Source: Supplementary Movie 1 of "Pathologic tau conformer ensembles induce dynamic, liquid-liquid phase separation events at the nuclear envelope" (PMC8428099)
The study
The authors add brain extracts from aged mice to cultured human cells that make fluorescently tagged tau, a microtubule-associated protein, and use live imaging to follow what the tagged tau and the cells do.

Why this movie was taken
It is the control for a matching movie of cells given extract from aged TgTau(P301L) transgenic mice. Here the extract (S1 brain fraction, delivered with a lipid transfection reagent) came from aged non-transgenic mice and has no seed-competent tau. The cells are a HEK293-derived line with doxycycline-inducible GFP fused to full-length human 0N4R tau carrying the P301L mutation. The single channel, shown in grey, is taken to be the GFP-tau signal; brighter means more tagged tau. Laser scanning confocal, one panel, 75 frames, 10 min apart. The printed clock (hours:minutes) runs from 00:00 to 12:20. The methods describe live imaging at 6 days after adding extract. Scale bar 10 µm.

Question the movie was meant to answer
In cells given control extract, where is the tagged tau, and do its distribution or the cells change over about 12 hours?

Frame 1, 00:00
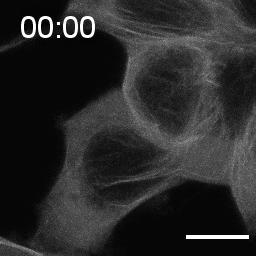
These cells make P301L tau fused to GFP. Tau normally binds along microtubules through its repeat domain and stabilises them, cycling quickly between the lattice and a soluble cytoplasmic pool. P301L lies in that repeat domain; in other work it weakens microtubule binding and makes tau easier to convert into β-sheet-rich assemblies when a matching seed enters the cell. The lipid reagent helps extract proteins reach the cytosol, but this extract comes from non-transgenic mice and lacks competent seeds. The movie therefore tests whether expression, transfection and imaging alone leave tau dispersed and the cells intact over 12 hours.

At the start, tau looks soluble and microtubule-associated. GFP-tau fills the cytoplasm of several closely apposed, spread cells as a smooth haze, with fine filaments and thicker bundles that curve around the nuclei and run along cell edges, as expected of tau-decorated microtubules, although no tubulin marker confirms this. The large, dim ovals, about 11–14 µm across, are probably nuclei that largely exclude tau; the faint strands crossing them are likely microtubules passing over or under the nucleus. No compact, intensely bright inclusions are visible in this optical plane, and the cells show no rounding or blebbing. Small oligomers would not be resolved, so their absence cannot be judged.

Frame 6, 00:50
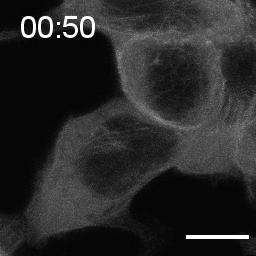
GFP-tau stays dispersed while the filaments it decorates keep rearranging, which fits tau on a dynamic microtubule network rather than tau locked into aggregates. In the lower cell, the bundle crossing the nuclear region lengthens and straightens by 00:20, then is gone from this plane at 00:30 while the nucleus remains. This supports the earlier reading that it passes over or under the nucleus. Fine strands also fade across the other cells, so a slight focal shift probably contributes alongside real bending, sliding or disassembly.

In the upper cell, tau-rich filaments become concentrated in a smooth arc along the border with the lower cell, most clearly from 00:40, perhaps as microtubules align beneath the curved cortex. The cells also remodel their free edges: the lower cell's base draws in, leaving a gap and thin extensions, as in ordinary motility. A small, faint branched spot over the upper nucleus at 00:50 may be converging filaments; it is not a compact inclusion.

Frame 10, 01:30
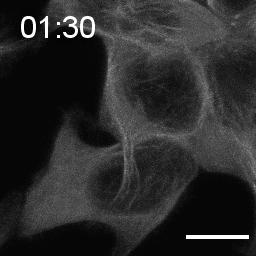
The upper cell reorganises its tau-decorated cytoskeleton, and a filament-filled protrusion probably reaches past it over its neighbour. At 01:00 the upper cell's cytoplasm spreads beyond the curved bundle, so that arc no longer marks the cell edge. At 01:10-01:20 a bright filament runs from the cell beyond the upper one down the upper cell's straightened free side and faintly into the lower cell's area; at 01:30 filaments form a bundle that splays about 11 µm across the lower nucleus. Microtubules inside a protrusion passing over or under the lower cell would explain this, and either the upper cell or the one beyond it could own the protrusion. Polymerisation and sliding could easily cover this distance in 20 minutes, but a focal change may have revealed part of the bundle.

The lower cell draws back its upper margin, leaving a gap and a pointed corner, while extending a process from its base, consistent with continued motility.

The branched spot is lost by 01:00, and a similar small fork over the upper nucleus at 01:20 is gone by 01:30, which favours transient filaments. GFP-tau still forms no lasting compact inclusion in this plane.

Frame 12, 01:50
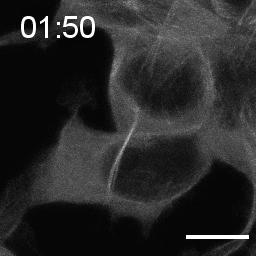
The tau-decorated filaments reaching over the lower cell draw together into a tight bundle, probably as microtubules slide and zip side by side; in other cells, abundant tau promotes such bundling. The splayed strands merge by 01:40 except for a fork at their far end. By 01:50 they form one thin, bright line about 14 µm long, with a bend near the upper nucleus. Packing more filaments into a narrow width could explain the brightness without tau aggregation, and the line's origin from separate strands supports this.

At 01:40 a fine tip projects past the lower cell's base, strengthening the idea of a protrusion from another cell lying over or under it. The tip is no longer clear at 01:50, so it retracted or left the plane. By 01:50 a faint line also crosses the upper nucleus from the cell beyond, keeping that cell a candidate source.

The lower cell withdraws its basal process to a short spike, while its upper corner carries a thin stalk with a faint fan, probably a small exploratory lamella. GFP-tau otherwise stays diffuse.

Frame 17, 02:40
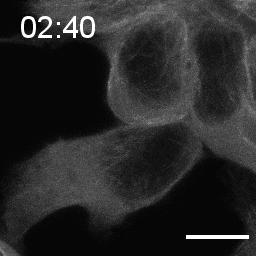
The tau-decorated bundle leaves the lower cell and then dissolves into loose strands, so it behaves as a transient, reversible microtubule structure rather than a tau aggregate. By 02:00 the lower cell has no bundle, and a bright bundle instead crosses the upper nucleus and continues into the cell beyond, with its tip near the base of that nucleus, about 17 µm behind the earlier tip. This is probably the same protrusion, swung aside and withdrawn toward a source beyond the upper cell, though a 10-minute gap leaves room for a second bundle replacing the first. It is thinner and splayed at the tip at 02:10, reduced to short curved strands at 02:20, and no longer distinct by 02:40. Retraction with unbundling or depolymerisation fits, though focus may contribute.

The upper cell draws in its lower end, and its tau-rich filaments follow the newly convex border with the lower cell. Its nucleus persists, so this is shape change, not mitotic rounding. The lower cell resorbs its stalked lamella to a spike by 02:20, then smooths that margin, while its body broadens away from the nucleus. GFP-tau stays diffuse and filamentous, without compact inclusions.

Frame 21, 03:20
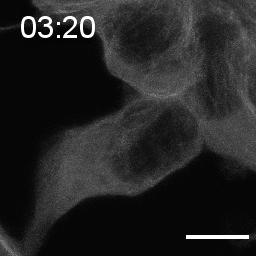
The upper and lower cells move together while keeping their contact, so their adhesion probably holds as the upper cell pulls back or the lower one advances. Their shared border shifts about 4–5 µm toward the upper cell, fastest after 03:10. The junction with the right-hand neighbour barely moves, which argues against stage drift. The lower cell resorbs its basal bulge to a fine spike by 03:10 and a smooth edge by 03:20, and its broad trailing body narrows, as expected of contractile retraction.

In the upper cell, the tau-poor nuclear area shrinks away from the border as GFP-tau cytoplasm and filaments fill its lower half. Nuclear displacement, overlying cytoplasm or a focal change could each explain this. Filaments also cross the right-hand nucleus.

At 03:10 a bright branched structure forms beside the lower nucleus, but it is lost by 03:20, fitting briefly converging microtubules rather than a stable inclusion. Most GFP-tau remains diffuse or filamentous.

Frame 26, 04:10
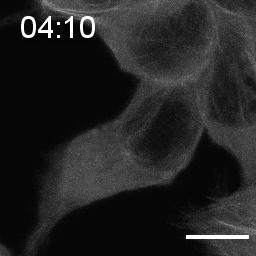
A cell margin to the right of the lower cell now spreads into open space, with microtubules probably following an actin-driven lamella. A faint GFP-tau veil appears at 03:30 but is mostly lost at 03:40. It returns at 03:50, then enters as a broad, feathery fan by 04:00-04:10, with decorated filaments pointing toward its front. The fan meets the right-hand neighbour's margin, but whether it belongs to that cell is unclear.

The lower cell narrows its tail and rounds its nuclear end, while its nucleus turns more upright and follows the shared border about 2 µm further toward the upper cell. A cleft opens between it and the right-hand neighbour as that cell's edge bows inward. The upper nuclear area broadens back toward the border, so its earlier shrinkage was not lasting.

Filaments converge again beside the lower nucleus at 03:40-03:50, then fade by 04:00. Recurrence there suggests a microtubule-organising centre, perhaps entering and leaving focus. GFP-tau remains diffuse and filamentous, without a lasting inclusion.

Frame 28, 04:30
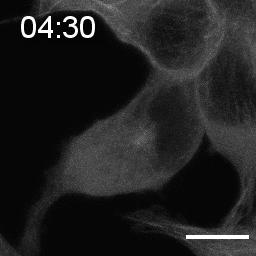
The lower cell is probably entering prophase. The filaments that bordered its nucleus at 04:10 are gone by 04:20, leaving smooth cytoplasm, while the focus beside the nucleus brightens to about 1.6 times the cytoplasm. At 04:30 the focus lies within about 1 µm of its former place and presses against an indented, less sharply outlined nucleus that still excludes tau. In other cells, interphase microtubules lose stability in prophase as centrosomal microtubules grow (PMC5778756), so a maturing centrosome explains both changes better than an inclusion does, though focus may contribute. The cell also pulls its trailing veil into a slim tail.

Beside the right-hand neighbour, the spreading fan becomes a narrower, longer protrusion as its filaments draw together: its tip advances about 7 µm beneath the lower cell by 04:30, while its lower flank pulls back. Tau-decorated microtubules probably align behind an actin-driven front. Filaments run along the gap's edge into its base, but the neighbour's own cytoplasm looks smooth there, so the fan could belong to that cell or to another overlapping it.

The upper cell draws in its free side by several micrometres, bringing filament-rich cytoplasm close around its nucleus. The shared border shifts only about 1 µm further, so contact holds.

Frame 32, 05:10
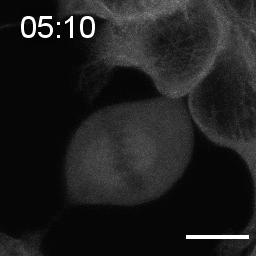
The lower cell enters mitosis. By 04:40 the boundary of its tau-poor nucleus is gone and GFP-tau fills that space, as expected once the nuclear envelope breaks down. A bright streak now lies where the perinuclear focus had been, which supports a centrosome organising a spindle. Irregular tau-poor patches at 04:50-05:00, probably chromosomes, give way by 05:10 to an oblique dark band about 11 µm long between two brighter zones. This fits chromosomes aligning at a metaphase plate between tau-decorated half-spindles, though no DNA marker confirms it.

The cell also rounds and reduces its tail to a faint strand, like a retraction fibre. Its tau looks smoother, perhaps because mitotic phosphorylation loosens tau from microtubules. The earlier tail narrowing may therefore have been the onset of rounding rather than motility alone.

The right-hand protrusion is largely lost by 04:50. The upper cell and right-hand neighbour then shift toward the dividing cell, and a feathery lamella spreads from the upper cell's side at 05:00-05:10. No compact inclusion appears.

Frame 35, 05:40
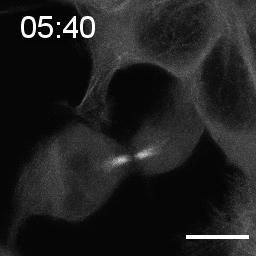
The lower cell completes anaphase and most of cytokinesis within 10 minutes, then builds a midbody. By 05:20 two daughters lie on either side of the former dark band, joined by a narrow neck. A tau-poor patch sits well back from the neck in each daughter, clearest in the left one and probably the segregated chromosomes, which strongly supports the metaphase reading. Fine tau-decorated filaments converge on the neck, as expected when an actomyosin furrow squeezes the central spindle into a bundle.

By 05:30 those filaments form two bars, and by 05:40 they are brighter, each about 3-4 µm long, with a dark gap under 1 µm between them. This is typical of midbody microtubules: in other cells the antiparallel overlap is so dense that antibodies often fail to label it (PMC6043910), and crowding might exclude GFP-tau too. Tight packing, perhaps with tau rebinding after mitotic dephosphorylation, explains the brightness better than aggregation. Abscission is not evident.

The left daughter's tau-poor area broadens, probably a re-forming nucleus, and both daughters respread. The upper cell's lamella reaches the left daughter and gains filaments, while feathery lamella also spreads beside the right-hand neighbour.

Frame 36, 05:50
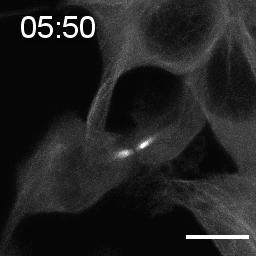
The daughters stay joined while their midbody microtubules compact further. Both GFP-tau bars become tighter and brighter, and the narrow dark gap between them persists, so the central overlap probably remains intact and abscission is still not evident. The bars shift about 1-1.5 µm toward the upper cell and the right one tilts more steeply, probably because the respreading daughters pull on a flexible bridge. The left daughter thickens its basal process, consistent with renewed adhesion.

Beside the right-hand neighbour, the feathery lamella advances roughly 9 µm in 10 minutes, passing below the right daughter and nearing the bridge. Tau-decorated filaments fan out behind its ragged front while its lower flank draws in, as in polarised, actin-driven spreading into space freed by the division. The upper cell's extension narrows into a filament-rich strut that now meets or overlaps the left daughter, its bundles perhaps aligned by tension. Tau elsewhere stays diffuse or filamentous.

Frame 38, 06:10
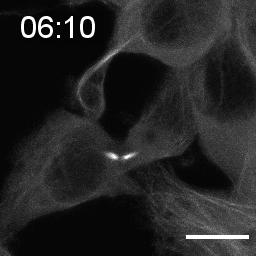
The daughters respread and rebuild interphase nuclei while still joined by the midbody. Its two GFP-tau bars fold from a shallow slant into a V, and their centres come about 1 µm closer, as expected of a flexible bridge going slack as the daughters' margins close around it. The dark gap persists and both bars stay bright, so abscission is still not evident. The left daughter's tau-poor area sharpens into an oval about 10 µm across, supporting nuclear re-formation. The right daughter's filaments extend in straight arrays toward the upper cell, consistent with regrowing interphase microtubules.

The upper cell partly withdraws its strut from over the left daughter. Its filaments first splay, then curve around a blunt end by 06:10, with a thin bright bundle in its neck. Microtubules probably bend against the rounded tip as it retracts.

The right-hand lamella pauses or draws back slightly at 06:00, then spreads beneath the bridge to meet or overlap the daughters. Elsewhere, tau remains diffuse or filamentous.

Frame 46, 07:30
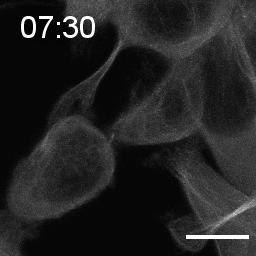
The daughters dismantle their midbody microtubules, a step that precedes abscission, about two hours after furrowing. The slack bridge straightens by 06:20, folds again at 06:30 and is straight once more by 06:40, as expected of a flexible link between moving daughters. Its two GFP-tau bars thin and dim steadily until about 07:00, and by 07:20 only specks remain, with a faint stub at 07:30. The daughters stay in view, so focus alone is an unlikely cause. In HeLa cells ESCRT-III recruits the severing enzyme spastin, and the microtubule cut averages 90 minutes after furrowing, well before the membrane cut (PMC10908825). An unlabelled membrane tether could therefore remain. Loss of the bars strengthens the case against aggregates.

After 07:00 the left daughter draws in its tail and rounds into a smooth oval, perhaps as tension or adhesion falls. The upper cell's strut again overlaps it, then buckles at 07:20 and ends in a small fan.

The right-hand lamella narrows into a filament-rich protrusion that crosses the right daughter by 06:40, then withdraws roughly 10 µm within 10 minutes. By 07:30 another process with a bright bundle and blunt tip crosses its base. Tau elsewhere stays diffuse or filamentous.

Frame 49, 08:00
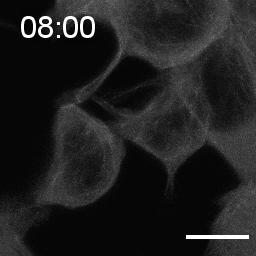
The right-hand protrusions collapse and their tau-decorated bundle disappears, so this bright structure also behaves like a reversible microtubule bundle rather than an aggregate. By 07:40 the broader protrusion has narrowed to a wedge and the bundle bows around a retracting blunt tip. At 07:50 only part of the bundle remains along the cell margin, and by 08:00 it is gone from this plane, through disassembly, unbundling or movement out of focus.

The right daughter then reshapes into the vacated space. Its smooth lower edge bulges, forms a corner by 07:50, and by 08:00 carries a filament-filled process about 5 µm long with a forked tip, perhaps an exploratory extension or tension on a remaining attachment. Its tau-poor area widens, consistent with nuclear expansion or a better-centred view.

The daughters stay apposed and the midbody bars do not return, supporting completed disassembly, though not proving abscission. The left daughter draws in its outer side and tapers where the upper cell's now slender strut meets it, suggesting adhesion under tension. GFP-tau stays diffuse or filamentous.

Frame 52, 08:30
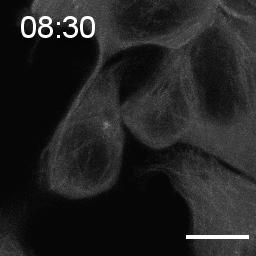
The left daughter spreads along the upper cell's strut and becomes teardrop-shaped. It rounds at 08:10, broadens toward the strut at 08:20, and by 08:30 has extended about 8 µm toward the upper cell, with a thin tau-rich line along its outer side that runs up into the strut. The strut may serve as an adhesive track, while the opposite end draws in and rounds. A bright focus of about 1 µm appears beside its nucleus only at 08:30. Its perinuclear position fits a centrosome, but a small tau inclusion cannot be excluded until its persistence is known.

The right daughter lengthens and thickens its process to about 9 µm at 08:10, then loses it within 10 minutes, leaving a smooth convex edge. It keeps a narrow contact with its sister.

A cell below the right-hand neighbour sends a feathery lamella into the vacated space, its front roughly 9 µm further on at 08:20 than at 08:00. By 08:30 the lower flank has drawn back, leaving a thin cleft against that neighbour and a curved, filament-bearing process that points toward the left daughter and reaches about 3 µm further. Other GFP-tau stays diffuse or filamentous.

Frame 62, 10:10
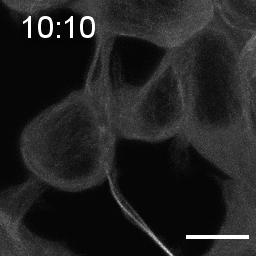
Several cells probe the daughters with transient, microtubule-filled protrusions. The upper cell's thin bundle crosses the left daughter from 08:40 and projects past its base with a small fan by 09:10-09:20. It withdraws to the daughter's upper margin by 09:50 and loosens into strands by 10:10, so the outer-side line noted at 08:30 probably belonged to this cell. A second connection forms beside it: the left daughter tapers to the upper cell's border by 08:50, and at 09:00-09:30 a tau-rich bundle continuous with that taper runs past the border for about 8 µm over or under the upper cell, then shortens and splays by 09:50. From below, another process enters with a splayed tip, advances about 12 µm between 09:40 and 10:10 to reach or overlap the left daughter, and its filaments zip into a bright bundle, again explaining brightness without aggregation.

The lower-right cell touches the right daughter by 08:50, withdraws by 09:20, then extends and retracts again. The left daughter spreads into corners, then rounds; its tau-poor nucleus persists, arguing against mitosis. It broadens its apposition to its sister.

The left daughter's perinuclear focus is gone by 08:40, and only a weaker spot lies beside the nucleus at 10:10. This favours a centrosome or converging filaments over a stable inclusion, although focus may contribute.

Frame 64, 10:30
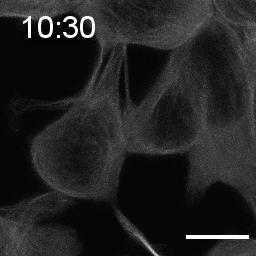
The protrusions around the daughters retract from one side as they explore another. The process from below shifts back several micrometres until its tip lies at the left daughter's lower corner. Its tau-decorated bundle straightens and by 10:30 loosens near the tip, consistent with reversible bundling. The connections between the left daughter and the upper cell spread into separate tau-rich strands by 10:30. A filament-bearing process, barely visible at 10:20, now reaches about 11 µm into open space and ends in a faint fan. It meets the outermost strand, so it probably branches from the upper cell's strut, though the left daughter could have made it.

The lower-right cell withdraws roughly 9 µm, while the right-hand neighbour spreads a blunt lobe into the gap. Another bright bundle crosses that neighbour's outer side only at 10:20. The right daughter's tau-poor nucleus rounds, but the cells around it shift in roughly the same direction, so some drift is likely.

The spot beside the left daughter's nucleus becomes branched at 10:20 and is lost by 10:30, again favouring converging filaments over an inclusion.

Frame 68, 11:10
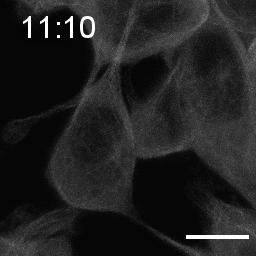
The left daughter lengthens toward the upper cell, probably under tension, along two separate connections. The outer strand runs from the upper cell's side into the outward process, so that process probably belongs to the upper cell. The inner strands zip together again: by 10:40 they converge near the upper cell's border, and from 10:50 a tau-rich bundle continuous with the daughter's taper runs past that border across the upper cell for at least 9 µm. This repeats the arrangement at 09:00-09:30, so the inner bundle may come from the left daughter or from a cell beyond, passing over or under the upper cell. The daughter's nucleus persists as its body tapers. A thin strand to the right daughter bows and fades by 11:10.

The outward process persists, its fan becoming a bulbous tip. The bundle from below dims but still meets the left daughter's lower corner. The right-hand neighbour withdraws its lobe by 10:40, and the lower-right cell spreads a feathery lamella back into the gap by 11:10.

At 11:00 fine filaments radiate from beside the left daughter's nucleus, strengthening the microtubule-organising-centre reading there. Filaments also cross the right daughter's nuclear area, though focus may contribute. No compact tau inclusion appears.

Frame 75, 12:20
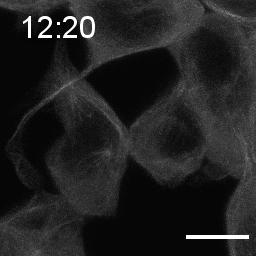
The upper cell's outward process lengthens, thins and bows: by 11:30 the cell's tau-decorated side runs continuously into it, confirming that it owns the process, which ends in a faint fan beside the cell below. Its microtubules are probably bundled under tension. The bundle across the upper cell is gone by 11:20, and the one from below the left daughter by 11:30. The left daughter's connection narrows to a crossing at 11:40, then the daughter spreads about 7 µm past it as a feathery, filament-bearing lamella, while its lower corner draws in.

Filaments repeatedly radiate from beside the left daughter's nucleus, clearly at 11:20 and 12:20, strongly favouring a microtubule-organising centre. A straight bundle beneath the right daughter forms by 11:40 but is lost by 12:20. The daughters end joined at a narrow contact.

Over 12 hours, GFP-tau stays diffuse or on reversible filaments, without a lasting compact inclusion in this plane, through mitosis and continued motility. Expression, transfection and imaging therefore did not produce visible aggregation or death here, though small assemblies remain untested.

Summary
P301L GFP-tau partitions between a diffuse cytoplasmic pool and filaments that are probably microtubules, so its pattern follows the cytoskeleton as cells move and divide. From 00:00 to 04:10, tau filled the cytoplasm, was largely excluded from nuclei, and lined cell edges and protrusions. A bundle formed from splayed strands by 01:50 and dispersed by 02:40, as expected of reversible microtubule zipping.

The lower cell then divided. At 04:20-04:30 it lost its perinuclear filaments while a focus brightened against the nucleus, probably prophase. Its nuclear boundary was lost at 04:40, a tau-poor band consistent with a metaphase plate appeared by 05:10, and two daughters stood apart by 05:20. Tau-rich midbody bars peaked around 05:40-06:10, dimmed from 06:20 and were nearly gone by 07:20-07:30, probably through microtubule severing before abscission, which was not itself resolved. The daughters respread and showed tau-poor interphase nuclei. Until 12:20 they and their neighbours kept extending and withdrawing tau-decorated protrusions, while filaments repeatedly converged beside the left daughter's nucleus.

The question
Tagged tau stays in the cytoplasm, diffuse or on filaments, and largely outside interphase nuclei; it fills the nuclear space only after nuclear breakdown in mitosis. Its local distribution changes with motility and division, but it forms no lasting compact inclusion; compare 00:00, 03:20 and 12:20. The brightest structures, the midbody bars at 05:50-06:10, disappear within two hours, and the perinuclear spot at 08:30 is gone by 08:40. In the matching movie of seeded cells, compact bright inclusions are present in every frame; here the only lasting signal of that kind is the midbody. Cytoplasmic signal falls by about a quarter over 12 hours, probably through bleaching or the changing mix of cells in view. No cell visibly dies, and one divides.

The movie answers clearly for visible inclusions in this field and plane. It answers only partly for the control condition, because it covers one small field and 12 hours late after extract addition, and cannot resolve oligomers or exclude out-of-focus inclusions.

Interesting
GFP-tau concentrates on two midbody arms with a dark gap between them (05:40-06:10). Dense microtubules, perhaps with tau rebinding after mitotic dephosphorylation, could explain this; in other work tau is phosphorylated in mitosis and binds microtubules less tightly (PMC4833329). Crowded overlap proteins could exclude the label from the gap. I am confident of the midbody, less so of the mechanism. Tubulin and PRC1 co-imaging, FRAP, and untagged or wild-type tau would test it.

Filaments recurrently converge beside nuclei, in the lower cell before mitosis (03:10-04:30) and in the left daughter (possibly 08:30; 10:20 and 11:00-12:20). A microtubule-organising centre is likely, and brief bright spots there could be mistaken for inclusions. Pericentrin labelling, z-stacks and nocodazole washout would distinguish them.

Neighbours send bundled protrusions toward or across the dividing cell and its daughters (05:00-12:20), and the left daughter's own taper connects to a bundle crossing the upper cell (09:00-09:30, 10:50-11:10). They may respond to freed space or altered adhesion, but similar protrusions before division (01:30-02:00) make a causal link uncertain. Membrane and actin markers, many tracked divisions, and cells with tau expression uninduced would test whether division or tau-driven bundling promotes them.

